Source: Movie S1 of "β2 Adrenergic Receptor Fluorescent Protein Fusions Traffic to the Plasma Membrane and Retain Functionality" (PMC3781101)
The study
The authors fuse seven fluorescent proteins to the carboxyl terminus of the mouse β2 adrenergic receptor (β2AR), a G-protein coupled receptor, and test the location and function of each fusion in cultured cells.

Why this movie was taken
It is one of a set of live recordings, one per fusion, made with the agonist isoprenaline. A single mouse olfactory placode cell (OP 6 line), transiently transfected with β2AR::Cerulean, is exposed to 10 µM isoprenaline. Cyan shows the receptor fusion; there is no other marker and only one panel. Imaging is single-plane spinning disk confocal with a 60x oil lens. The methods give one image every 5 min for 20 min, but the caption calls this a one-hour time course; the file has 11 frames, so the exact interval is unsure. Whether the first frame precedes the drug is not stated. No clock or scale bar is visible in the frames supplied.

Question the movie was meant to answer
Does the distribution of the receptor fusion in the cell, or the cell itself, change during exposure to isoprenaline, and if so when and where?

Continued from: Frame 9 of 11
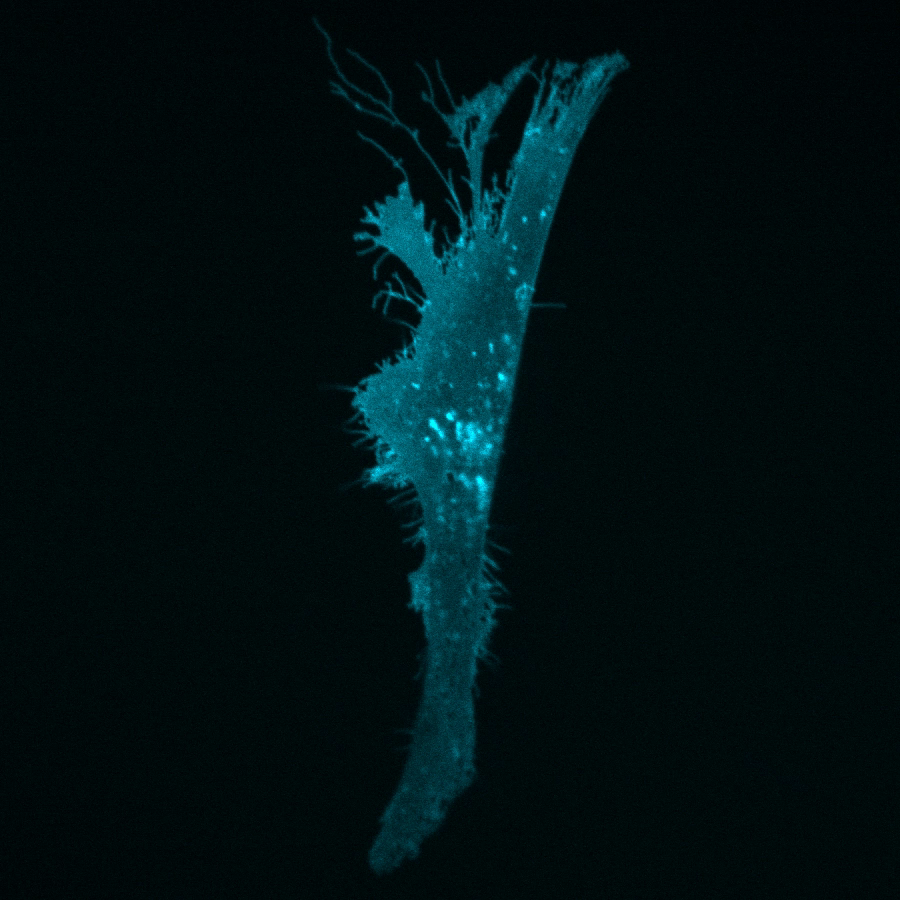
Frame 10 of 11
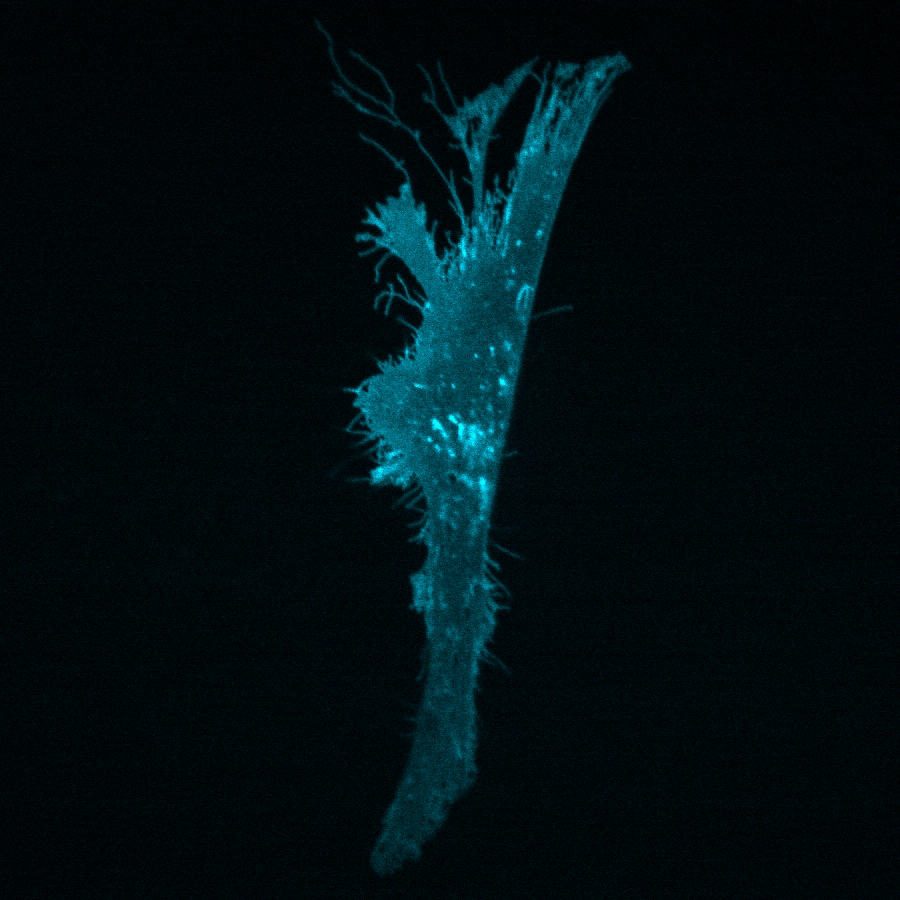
The front arm's contents and surface make a large step inward together. The gaps in the tip sheet reach further into the arm, leaving longer strands to the still-anchored outermost contact. The arm's puncta jump toward the mid-body by about 2% of the cell's length near the tip, more than double the last step, and progressively less toward the central cluster. The base of the lateral spike, a surface structure, slides the same way by about as much as its neighbouring punctum. Dynein on endosomes alone would not explain that, so it strengthens the case for bulk flow or drag, perhaps actomyosin contraction. The straight edge keeps its line, so the movement runs along the arm and not across it.

The small receptor-rimmed ring has lengthened into a hairpin-like loop along the edge. Its far end stays put while its near end follows the spike base, as a membrane fold stretched along a moving surface would; a tubulating compartment remains possible.

Receptor-rich streaks now stand out at the arm's inner base, probably membrane bunched at the roots of retraction fibres, and more small spots appear in the arm and tail. The mid-body clusters persist, slightly more streaked. Some added spots may be endosomes, but this frame is noisier and the surface shows no loss, so uptake is not settled.

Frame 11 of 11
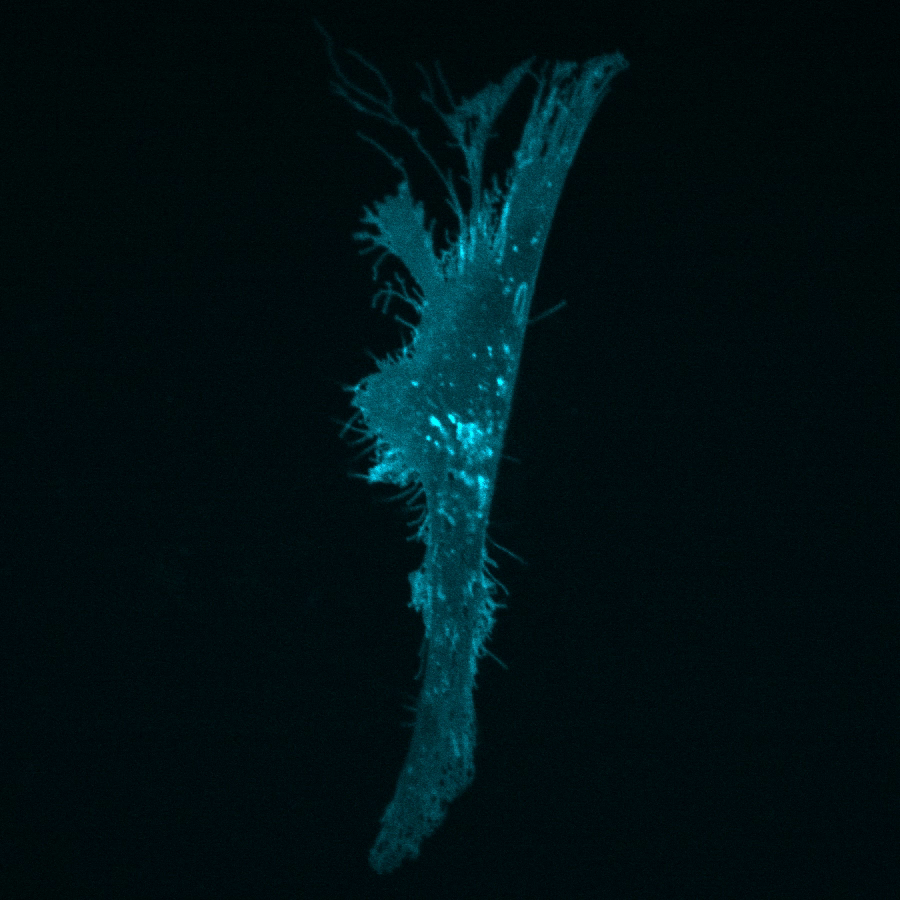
The cell ends the recording still pulling in its front arm. Gaps between the tip strands persist well into the arm. Puncta there again step toward the mid-body, by less than in the last interval, most near the tip and hardly at all by the central cluster, as bulk flow or drag predicts. The hairpin now looks like a closed, elongated ring, so I leave open whether it is a membrane fold or a large vacuole.

The receptor's dimming at the surface is not cell-wide. The branched processes, lamellae and arm near the tip lose about a third of their signal, the body 10–15%, and the tail is slightly brighter and more detailed. Receptor uptake over the whole cell would not brighten the tail, so a focal plane that has risen at the front and sharpened at the tail is the simplest reading; the step should not be counted as internalisation.

Mid-body puncta stay bright, and spots and streaks stand out more in the upper tail, partly for the same reason. The tail end also turns lacy, probably as its sheet begins to perforate.

Overall, progressive retraction is clear. Puncta have gained steadily on the sheet across the movie, which suggests net internalisation, but focus and membrane bunching contribute, and neither change can be assigned to isoprenaline from this cell alone.

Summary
The β2 adrenergic receptor cycles between plasma membrane and endosomes. In other cells, agonist drives cAMP signalling, then β-arrestin- and clathrin-dependent uptake. The Cerulean tag reports receptor location, not signalling.

Times are uncertain: 5-min spacing would make the movie about 50 min, the caption implies about an hour, and the methods give only 20 min.

In frame 1 the receptor already occupied both surface and mid-body puncta, probably endosomes or lysosomes. Between frames 1 and 3 (about 0–10 min at 5-min spacing) the tip ruffle collapsed and puncta in the front arm moved quickly toward the mid-body, then slowed. Mid-body puncta regrouped, and over frames 3–7 (about 10–30 min) they gained on the surrounding sheet. The waist margin drew back from frame 4, fastest by frame 5, finally losing about a third of the local width, while spikes appeared along the waist and upper tail. Slits at the tip lengthened from frame 3 and became wide gaps by frame 6; the stalked lamella perforated in frame 7; the gaps cut into the arm in frames 9–10, and the tail end turned lacy in frame 11. The outermost contact, long branched processes and straight edge held. Rising contractility or weakening adhesion could have driven this.

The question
The movie answers this partly. The cell itself clearly changes: local retraction begins at the tip and waist by frames 3–5, and spreads to the stalked lamella and arm in frames 6–11. Receptor distribution probably changes too: relative to the sheet, mid-body puncta signal roughly doubles, with most of the gain by frame 7, though the surface still holds much receptor. Absolute brightness is not a safe guide, since the whole cell brightens by a fifth in frame 2. In frame 11 the front dims while the tail brightens, which looks like focus and not uptake. Sharper focus from frame 4, and membrane bunching late on, may account for part of the gain.

Companion movies help only in part. The untreated GFP-fusion cell already has internal puncta, whose share of the signal stays flat over 20 min, whereas it rises in the treated GFP and mCerulean3 cells. This supports agonist-driven uptake as the usual response. Puncta in frame 1 still cannot be called agonist-induced. Treated companion cells also withdraw lamellae or arms, but one arm of the untreated cell thins as well, so retraction cannot be assigned to isoprenaline.

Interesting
1. The arm's puncta move toward the mid-body throughout, fastest near the tip: about 3% of the cell's length per interval at first, then under 1%, then about 2% again in frame 10. The base of a lateral spike moves with them late on, favouring bulk flow or drag. But the early movement precedes visible opening of the arm, so dynein or an earlier flow may contribute; I am moderately confident. Imaging endosomes with myosin and microtubule markers, with blebbistatin or a dynein inhibitor, would test this.

2. A compact punctum at the straight edge becomes a ring (frame 9), then a hairpin and an elongated ring (frames 10–11), while the spike beside it grows to about 5% of the cell's length. Its near end follows the spike base, so a stretched membrane fold is my favoured reading; a macropinosome or swollen endosome is possible. Z-stacks with extracellular dextran and an endosomal marker would distinguish these.

3. The lamella and tip sheets perforate into strands while distal contacts hold, and filopodia extend past the old outline as other margins retreat. Sheet collapse, adhesion release and filopodial growth therefore seem separable. The gaps are clear; their mechanism is a guess. Paxillin and actin imaging, with vehicle, β-blocker and forskolin conditions and a low-light control, would test adhesion, receptor and cAMP involvement.

